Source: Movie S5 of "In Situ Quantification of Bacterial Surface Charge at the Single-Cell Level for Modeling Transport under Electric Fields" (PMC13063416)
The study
The authors track single Staphylococcus epidermidis cells (round, about 1 µm, no flagella) in water between two parallel carbon electrodes 680 µm apart, and calculate each cell's effective surface charge from its velocity in the field.

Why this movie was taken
It belongs to the comparison of growth phases. The main text calls Movie S5 lag-phase cells (1.5 h culture), but the supplement list calls it exponential-phase cells (7 h), so the phase is unsure. Single panel, differential interference contrast, no fluorescent marker; cells outside the focal plane are not tracked. The cells were washed and put in deionized water (pH 5.8). The field lies in the image plane, along the y direction; 0.38 kV/m was used for the charge calculation, but the movie's own setting is not stated. Frames were typically taken every 200 ms for 10–30 s. No clock or scale bar is printed.

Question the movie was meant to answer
How do cells from this growth phase move in the channel, in what direction and how fast, and how much do individual cells differ?

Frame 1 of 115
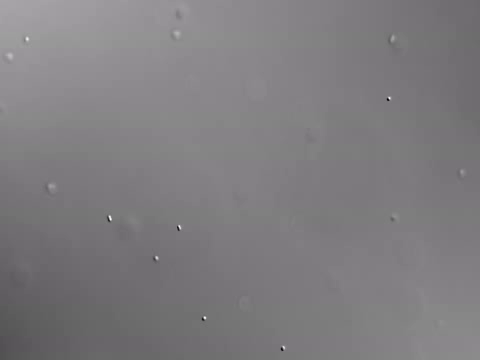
The system is a dilute suspension of Staphylococcus epidermidis, whose surface chemistry should determine how each cell moves in the field. From other work, its thick peptidoglycan wall carries teichoic acids with negative phosphates, partly offset by positively charged D-alanine esters, while wall proteins add ionizable carboxyl and amino groups. Near pH 5.8 the balance is normally net negative, so the cells should be pulled toward the anode until viscous drag balances the electric force. In deionized water few ions screen that charge. Lacking flagella, the cells cannot swim; only the field, Brownian motion, settling and any flow of the water can move them. Growth phase may alter wall composition, and the experiment asks how far that shows up as differences in cell velocity.

Here the cells are well dispersed, with no large clumps. Several sharp, compact bodies lie in the focal plane, while blurred ones float at other depths and would not be tracked. Two neighbouring sharp bodies are elongated, probably cocci still paired after division or dividing; a pair would feel more drag and carry more total charge than a single coccus. They alone cannot settle whether this culture is in lag or exponential phase. One frame cannot show whether the field is on or the cells are migrating.

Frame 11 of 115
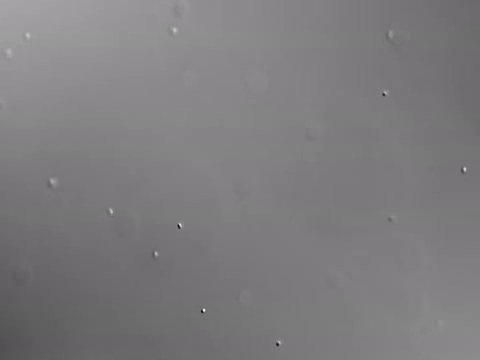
The cells are now drifting together along the field axis. Nearly every coccus that can be followed, sharp or blurred, has shifted toward the same side by roughly a cell length, gradually and without a visible jump. This fits electrophoresis: if the walls are net negative, the anode lies on that side. Water flow, including electroosmosis along the chamber surfaces, could also contribute, since all cells share the direction and the polarity is not shown.

The advances are unequal. Of the two elongated bodies, one moved several times farther than its neighbour, and a blurred cell on the opposite side slipped sideways with almost no advance. That need not mean different charge: sideways scatter is similar in size to the spread in advance, so Brownian motion could explain much of it over so few frames. Cells also wander in depth: the farther-moving elongated body and a nearby coccus blur while another cell sharpens, so settling alone is unlikely.

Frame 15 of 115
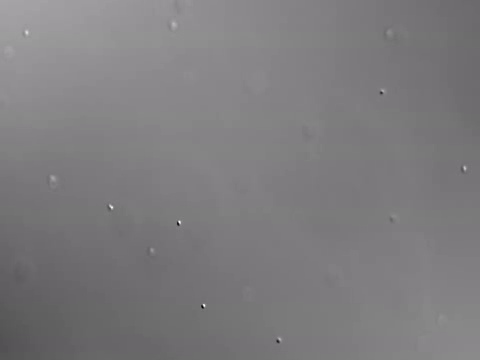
The cells keep migrating toward the same side, so a steady drive is now better supported than chance diffusion. Nearly all trackable cocci advance again, from barely at all to more than one cell length. The file holds each image for two or three frames, so at 200 ms per image this takes only about 0.4 s; the instants when every cell stops are repeats. Net negative walls pulled toward the anode remain the likely cause, though water flow would also carry the cells together.

Some differences now persist. The elongated body that led earlier again outruns its neighbour, though by less, while the blurred cell that barely advanced lags again. Persistence hints at unequal wall charge, but electroosmotic flow that varies with depth could do the same. Brownian motion still matters: the neighbour stalls, then advances, while others progress more evenly.

The leading body returns toward focus as a longer, oblique outline with a turned axis, which fits paired cocci tumbling by rotational diffusion.

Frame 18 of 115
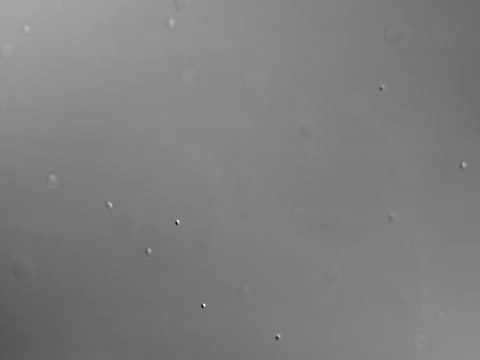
The cells go on advancing toward the same side, so the steady drive persists, but their speeds remain very uneven. Only one new image separates this moment from the last, about 0.2 s, yet several cocci gain most of a cell length while others barely advance. The leading elongated body again outruns its neighbour, and the blurred laggard gains little. Some sharp cells at nearly the same depth also differ severalfold, so depth-varying flow is less likely to be the whole cause. Unequal wall charge could contribute, but a 1 µm sphere in water should diffuse roughly 0.4 µm along each axis in this time, enough to blur the differences.

Sideways motion now has a shared direction: most cells shift the same way across the field axis, and one slips sideways without advancing. Random diffusion alone would scatter them both ways, so brief bulk water flow or stage drift probably adds to it. A cell near one edge of the view fades as it leaves focus, consistent with continued wandering in depth.

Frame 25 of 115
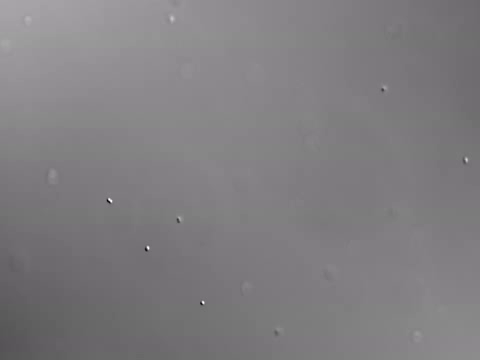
The cells keep drifting the same way along the field axis, so the shared drive still holds. Over about 0.6 s, most advance between half a cell length and two, averaging about one. That is roughly 1.7 µm/s if a coccus spans 1 µm. A zeta potential near -17 mV, reported for S. epidermidis under other conditions [PMC6394969], would give about 3–5 µm/s at 0.38 kV/m. The cells may therefore feel a weaker field, perhaps through electrode polarization, or opposing electroosmosis, or carry less charge; bulk flow alone could also explain the drift.

One fairly sharp coccus stalls and ends slightly behind its start, while the two-lobed pair again outruns its neighbour. Diffusion alone should scatter 1 µm cells by about 0.7 µm in this time, so unequal charge is not required. Sideways shifts now go both ways, weakening my earlier case for a shared sideways drift.

The pair and a nearby coccus sharpen while their neighbour and another cell blur, which fits cells wandering independently in depth.

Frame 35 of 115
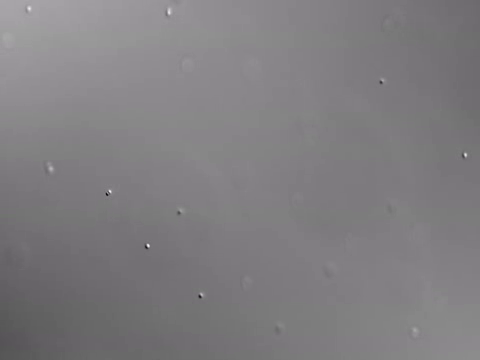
The cells keep a shared velocity along the field axis. Nearly every coccus advances to the same side, while sideways shifts are smaller and go both ways with a slight common lean. Over about 0.8 s at 200 ms per image, advances range from about half a cell length to more than two, roughly the same average speed as before. The drive is therefore steady, but still cannot be assigned to wall charge over water flow.

The two-lobed pair turns by roughly a quarter turn, at one point lying across the field axis. Rotational diffusion turns a doublet of this size by something like 45° about each axis in 0.8 s, so this is a large swing but within thermal reach, and the field is not visibly holding the pair aligned. The pair travels as far as a blurring cell beside it, but about three times farther than a sharp coccus nearby. Diffusion should scatter positions by about 0.8 µm, so this does not yet demand unequal charge.

Two cells near one edge sharpen as the pair's companion blurs, again showing independent depth wandering.

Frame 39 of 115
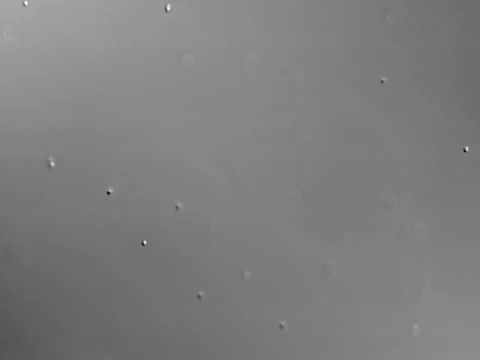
The cells keep migrating to the same side, but their ranking has changed, which weakens the case for stable charge differences. In about 0.4 s, many advance most of a cell length or more, including blurred cells at other depths, while the two-lobed pair and two single cocci gain a fifth of one or less. The pair had repeatedly outrun its elongated neighbour, yet that neighbour now goes many times farther. I gave its earlier persistent lead too much weight as a hint of unequal wall charge; a fixed charge should not reverse such a ranking within a second, whereas diffusion of roughly 0.6 µm in this time could do it.

The pair first lies obliquely to the field axis with both lobes sharp, then one lobe blurs, so it has probably tipped out of the focal plane. Such tumbling again suggests that thermal motion outweighs any alignment by the field.

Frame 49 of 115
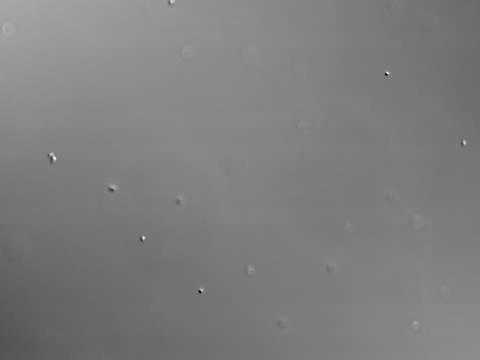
The cells keep their slow drift to the same side. Over about 0.8 s, most gain between one and two cell lengths, while sideways shifts go both ways; one coccus leaves the view on the leading side. Sharp cells now advance fairly alike, giving little sign of large charge differences. Several strongly blurred cells, well away from the focal plane, go about half as far again. That revives depth-varying flow, such as electroosmosis along the chamber walls, as a possible contributor, although other blurred cells lag and their centres are hard to place.

A body beside the tumbling pair, blurred until recently, comes into focus and shows what look like three lobes in a bent arrangement, while the pair itself goes out of focus. It is probably a small cluster of cocci. In S. aureus, each division plane is perpendicular to the one before [PMC7427965], and daughters that stay attached would form such bent groups. This cluster moves about as far as single cells, as expected if drag and charge grow together or flow carries all of them.

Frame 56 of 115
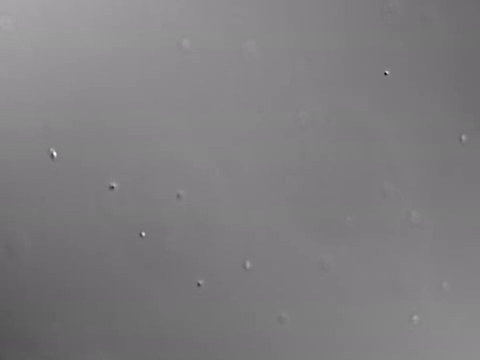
The cells keep their drift to the same side, but not in step, as expected when thermal kicks ride on a slow, steady drive. The far-side sharp coccus edges forward, then slips back almost to its start. The lowest sharp one waits, then gains nearly two cell lengths as it blurs out of focus. A change in field would affect all the cells at once, so these separate pauses point to diffusion.

Advances spread only slightly more than sideways shifts do, leaving little need for unequal charge. Those sideways shifts, about half a cell length, are somewhat below the 0.7 µm expected from diffusion in about 0.6 s. A coccus may therefore span less of the view than I assume, and the true speed could be moderately higher than I estimated.

Blurred cells again advance somewhat farther on average, keeping depth-varying flow possible. The cluster's lobes merge into one elongated outline, probably as it tumbles out of the focal plane.

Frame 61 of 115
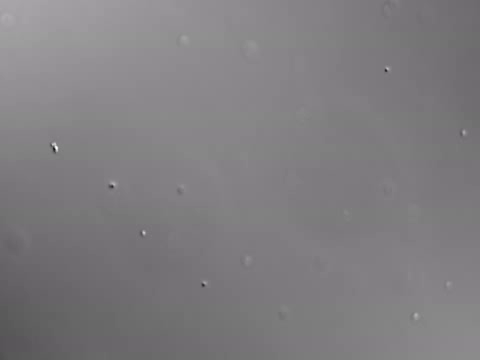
The cells keep their slow drift along the field axis, but this short stretch again separates them. It covers about 0.4 s. The cluster advances by about one and a half cell lengths, while a sharp single coccus and the pair near it barely move. A larger body in deionized water, where the ion cloud around it is thick, can have a somewhat higher electrophoretic mobility, but not a severalfold one. Because the cluster has otherwise kept pace with the average, thermal scatter remains the simpler explanation.

The lowest sharp coccus shows that scatter: it edges forward, slips back, and ends up displaced mainly sideways. A blurred cell near one edge also moves sideways with little advance, while most others shift little across the axis.

Many blurred cells outpace the sharp single cocci, again allowing depth-varying flow, though one faint cell shows no clear advance. The cluster resolves into separate lobes again, supporting attached cocci tumbling through focus.

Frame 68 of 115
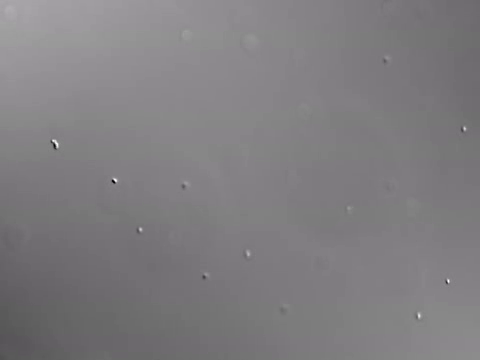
The cocci keep drifting to the same side, and their ranking reshuffles again, as expected when diffusion dominates differences over short stretches. In about 0.6 s, most gain around one cell length. The far-side sharp coccus and the lowest sharp one, both of which slipped back earlier, now lead with about two and a half and two. The cluster, recently ahead, advances early and then slows, while a coccus near the opposite corner moves almost only sideways. Such reversals do not fit a fixed severalfold difference in wall charge.

Blurred cells no longer clearly outpace sharp ones, which weakens my case for depth-varying flow. Most cells lean slightly to the same side across the field axis, so weak bulk flow or stage drift may be adding to the random scatter, although one sharp coccus goes the other way.

Several cells sharpen while the leading far-side coccus blurs, again showing independent wandering in depth. The cluster turns into a bent, elongated outline, consistent with attached cocci tumbling.

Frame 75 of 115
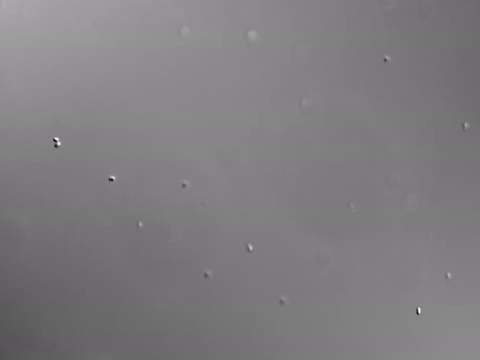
The cells keep drifting to the same side, but this time their advances scatter more along the field axis than across it. Over about 0.6 s, advances run from almost none to about two cell lengths, while most sideways shifts stay within about half a length. That modestly weakens my earlier claim that the two spreads are nearly alike. Thermal kicks should be equal in both directions, so any excess could come from unequal wall charge or flow varying with depth, though so few cells could show it by chance.

The cluster and its neighbour gain about half a length, and one blurred coccus slips back by nearly a length before recovering; other blurred cells are among the fastest. Depth therefore gives no simple ordering. Sideways shifts go both ways, weakening the recent lean.

The cluster turns and shows three lobes again. The lowest sharp coccus comes into focus as its neighbour blurs.

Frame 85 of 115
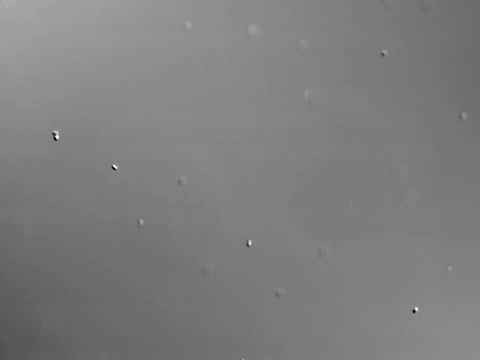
The cocci keep drifting slowly to the same side, with averages much the same as before, so the drive shows no sign of weakening. Over about 0.8 s, advances run from about a quarter of a cell length to nearly three. Both extremes belong to sharp bodies: the cluster's neighbour, the pair, leads steadily, while the lowest sharp coccus shifts mainly sideways. Blurred cells span nearly the same range, so flow varying with depth cannot be the main cause of this spread. Nor do fixed charge differences fit easily, since the pair lagged just before. Scatter along the field again exceeds sideways scatter, though only modestly; fluctuations in speed, rather than a fixed ranking of cells, would explain that best.

The pair turns from lying across the field axis to an oblique angle, and the cluster's three lobes collapse into two, both consistent with thermal tumbling rather than alignment by the field. A new cell appears at the trailing edge as the population moves through.

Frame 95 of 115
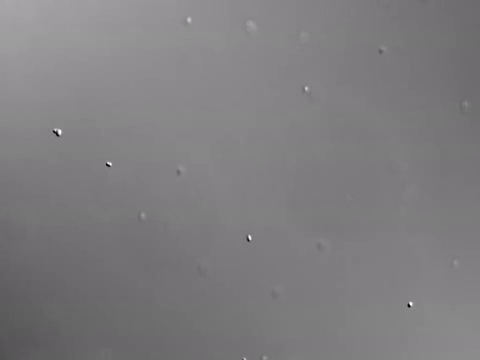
The cells keep their slow, shared drift, and this interval gives little reason to invoke unequal wall charge. Over about 0.8 s, the cocci gain on average a little over one cell length. Their scatter across the field axis is about as large as their scatter along it. Thermal motion predicts that equality, whereas large charge differences would widen only the advances.

The four sharpest bodies, the cluster included, advance by broadly similar amounts, while blurred cells range from a slight slip back to nearly three lengths. Their depths and centres are less certain, so flow that varies with depth remains possible. The pair beside the cluster, which led last time, now shifts farther sideways than forward, another reversal.

The cluster turns to show three cocci packed in a compact triangle, so the earlier bent and elongated outlines were probably views of it from other angles. The pair swings back toward lying across the field, again without visible alignment.

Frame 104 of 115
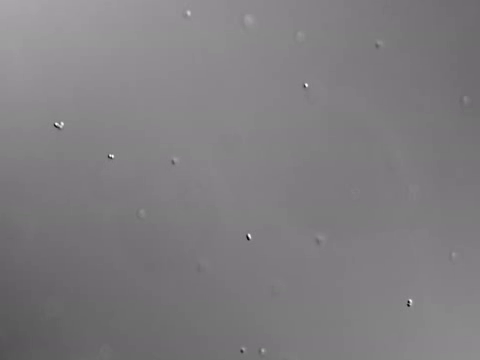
The cocci keep drifting to the same side, averaging a little over one cell length in about 0.8 s, but the sharp bodies separate after advancing alike last time. The cluster and its paired neighbour each gain about two cell lengths, the pair fastest near the end. The central sharp body slips back late and finishes only slightly ahead of where it began, and the lowest one gains only half a length. Scatter along the field axis is barely larger than sideways scatter, so thermal motion could explain most of this, with some room left for unequal charge or uneven flow. Most cells also lean slightly to one side, so weak bulk flow or stage drift may be present.

The lowest sharp "coccus" now shows two lobes along the field axis, so it is probably a pair. The tumbling cluster opens into a V with a gap between its outer cocci, which suits a bent chain better than the compact triangle I proposed. Incomplete separation after division would explain both.

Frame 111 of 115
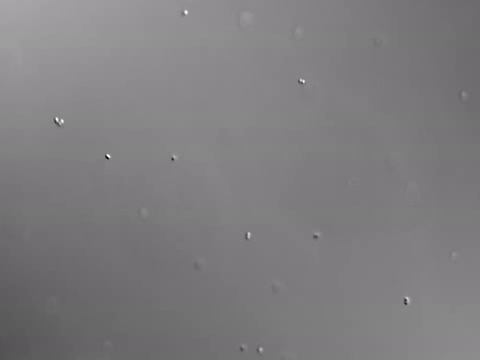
The cells keep their drift along the field axis but more slowly, advancing on average a little over half a cell length in about 0.6 s, or roughly 1 µm/s against about 1.7 µm/s before. Most cells slow together, so a weaker drive or opposing flow is possible, though the stretch is short. Most also shift to one side across the axis. Random diffusion should nearly cancel sideways, so weak bulk flow, stage drift or a slightly tilted field probably adds to the motion.

The pair beside the cluster, which just outran most cells, now edges forward, slips back and ends with only a sideways shift, while the cluster still advances. This reversal again fits thermal scatter better than fixed charge differences. The pair also swings from across the field to nearly along it, then turns oblique, so the field does not hold it aligned.

A compact body on the leading side, recently come into focus, now shows two lobes, so it is probably a pair. My earlier comparisons with "single" cocci therefore likely included pairs, whose drag and total charge differ. Attached pairs indicate incomplete separation, but do not settle the growth phase.

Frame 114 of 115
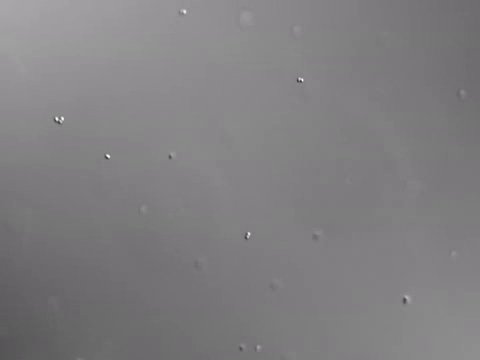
The cells are still drifting slowly to the same side as the movie nears its end, so the steady drive has lasted throughout without a visible reversal. One new image, about 0.2 s, has passed, and most gain a quarter to half a cell length. A single coccus near the pair and two faint cells lead, and the cluster advances about as far as average. The pair and the central sharp body hardly advance. The pair stalls as it did just before, but it had recently outrun most cells, so thermal scatter still explains the ranking better than fixed wall charge. Most sideways shifts lean the same way again, favouring weak bulk flow, stage drift or a tilted field.

The cluster still holds its bent, three-coccus shape. The central body turns oblique and resolves two lobes, while the lowest pair shows only one, probably tipping out of the focal plane. Attached cells and free tumbling thus recur to the end. Direction and slow speed are clear, but individual charge differences remain unresolved by eye; longer tracks and a flow control would be needed.

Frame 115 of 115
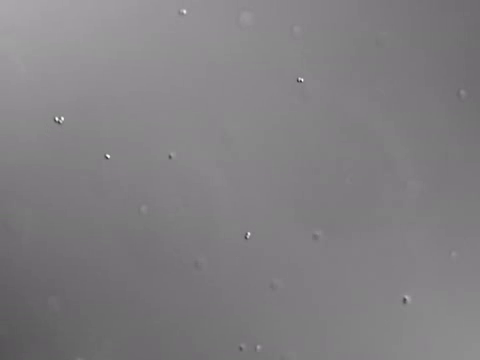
The cells show no measurable change in this last step. The single cocci, the pairs and the three-coccus cluster all keep their positions, orientations and focus, and so do the blurred cells at other depths. Switching off the field would stop electrophoresis but not thermal motion, and a free 1 µm cell should still diffuse about 0.4 µm along each axis in 200 ms. So complete stillness in every cell at once is most likely a repeated frame, and it says nothing about the field, wall charge or attachment to a surface.

The answer therefore rests on the earlier frames: a slow, shared drift along the field axis, with individual rankings that reshuffle as diffusion would predict. Wall charge may drive that drift, but this movie alone cannot separate it from water flow.

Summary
*S. epidermidis* cocci cannot swim, so the field, water flow, settling and thermal motion must move them. From other work, the wall is usually net negative, so electrophoresis would carry them toward the anode; polarity is not shown here. The file repeats each image for two or three frames: 115 frames hold 48 distinct images, or about 9.4 s at 200 ms per image. From the first new image (frame 3, about 0.2 s) to frame 115, the cells kept a shared, slow drift along the field axis, with no reversal. Their average speed held until about frame 95 and was somewhat lower in frames 104–115. Individual cells stalled, slipped back and swapped rank within a second, while attached cells tumbled and wandered through focus, as thermal motion would do. One pair resolved by about frame 30, a three-coccus cluster by frames 49–75, and more pairs by frames 104–114. The cluster was a blurred body at frame 1; the early leading pair is its neighbour.

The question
Largely answered. Frames 1, 25, 61, 95 and 115 show one direction for all linked cells. If touching cocci lie about 1 µm apart, twelve linked cells advanced on average about 16 µm (12–20 µm), or roughly 1.7 µm/s. Sideways scatter is still somewhat below diffusion's prediction, so the scale may be off and the true speed up to about 2.7 µm/s. Total advances vary by about 14% (standard deviation), no more than sideways positions do. The spread grows in proportion to time, as diffusion does, and fast cells in the first half are not clearly fast in the second. Lasting charge differences are thus not needed, though modest ones could hide in so few short tracks.

In the study's field-free movie, cells show no net drift along this axis, only a slow one across it, while field movies drift along it in either sense. That supports a field-driven motion, by electrophoresis, electroosmosis or both. The other growth-phase movie drifts the same way about 1.75 times faster, but phase and charge sign cannot be read from these images.

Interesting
1. Over single image steps, cells scatter more along the field than across it (about 1.6 times in variance), whereas field-free cells scatter almost equally. Because the ranking does not last, speeds probably fluctuate, perhaps as cells wander through flow that varies with depth. Low to moderate confidence. Track the same cells and neutral beads in three dimensions, with the field reversed; then compare a *dlt* mutant lacking teichoic-acid D-alanylation, which should be more negative.

2. Several "single" cocci proved to be pairs, and three stayed joined. Incomplete separation after division is likely, though post-wash aggregation is possible. Moderate confidence. Stain septa and walls, count attached cells in both phases, and compare mutants in the major autolysin AtlE, which helps daughters separate [PMC2837410].

3. Pairs and the cluster tumbled freely, with the cluster drifting about as fast as the average cell. Any charge asymmetry, for example between new septal and older wall, is probably too weak to orient them at this field. Low to moderate confidence. Track orientation against field strength, with new wall labelled by fluorescent D-amino acids.

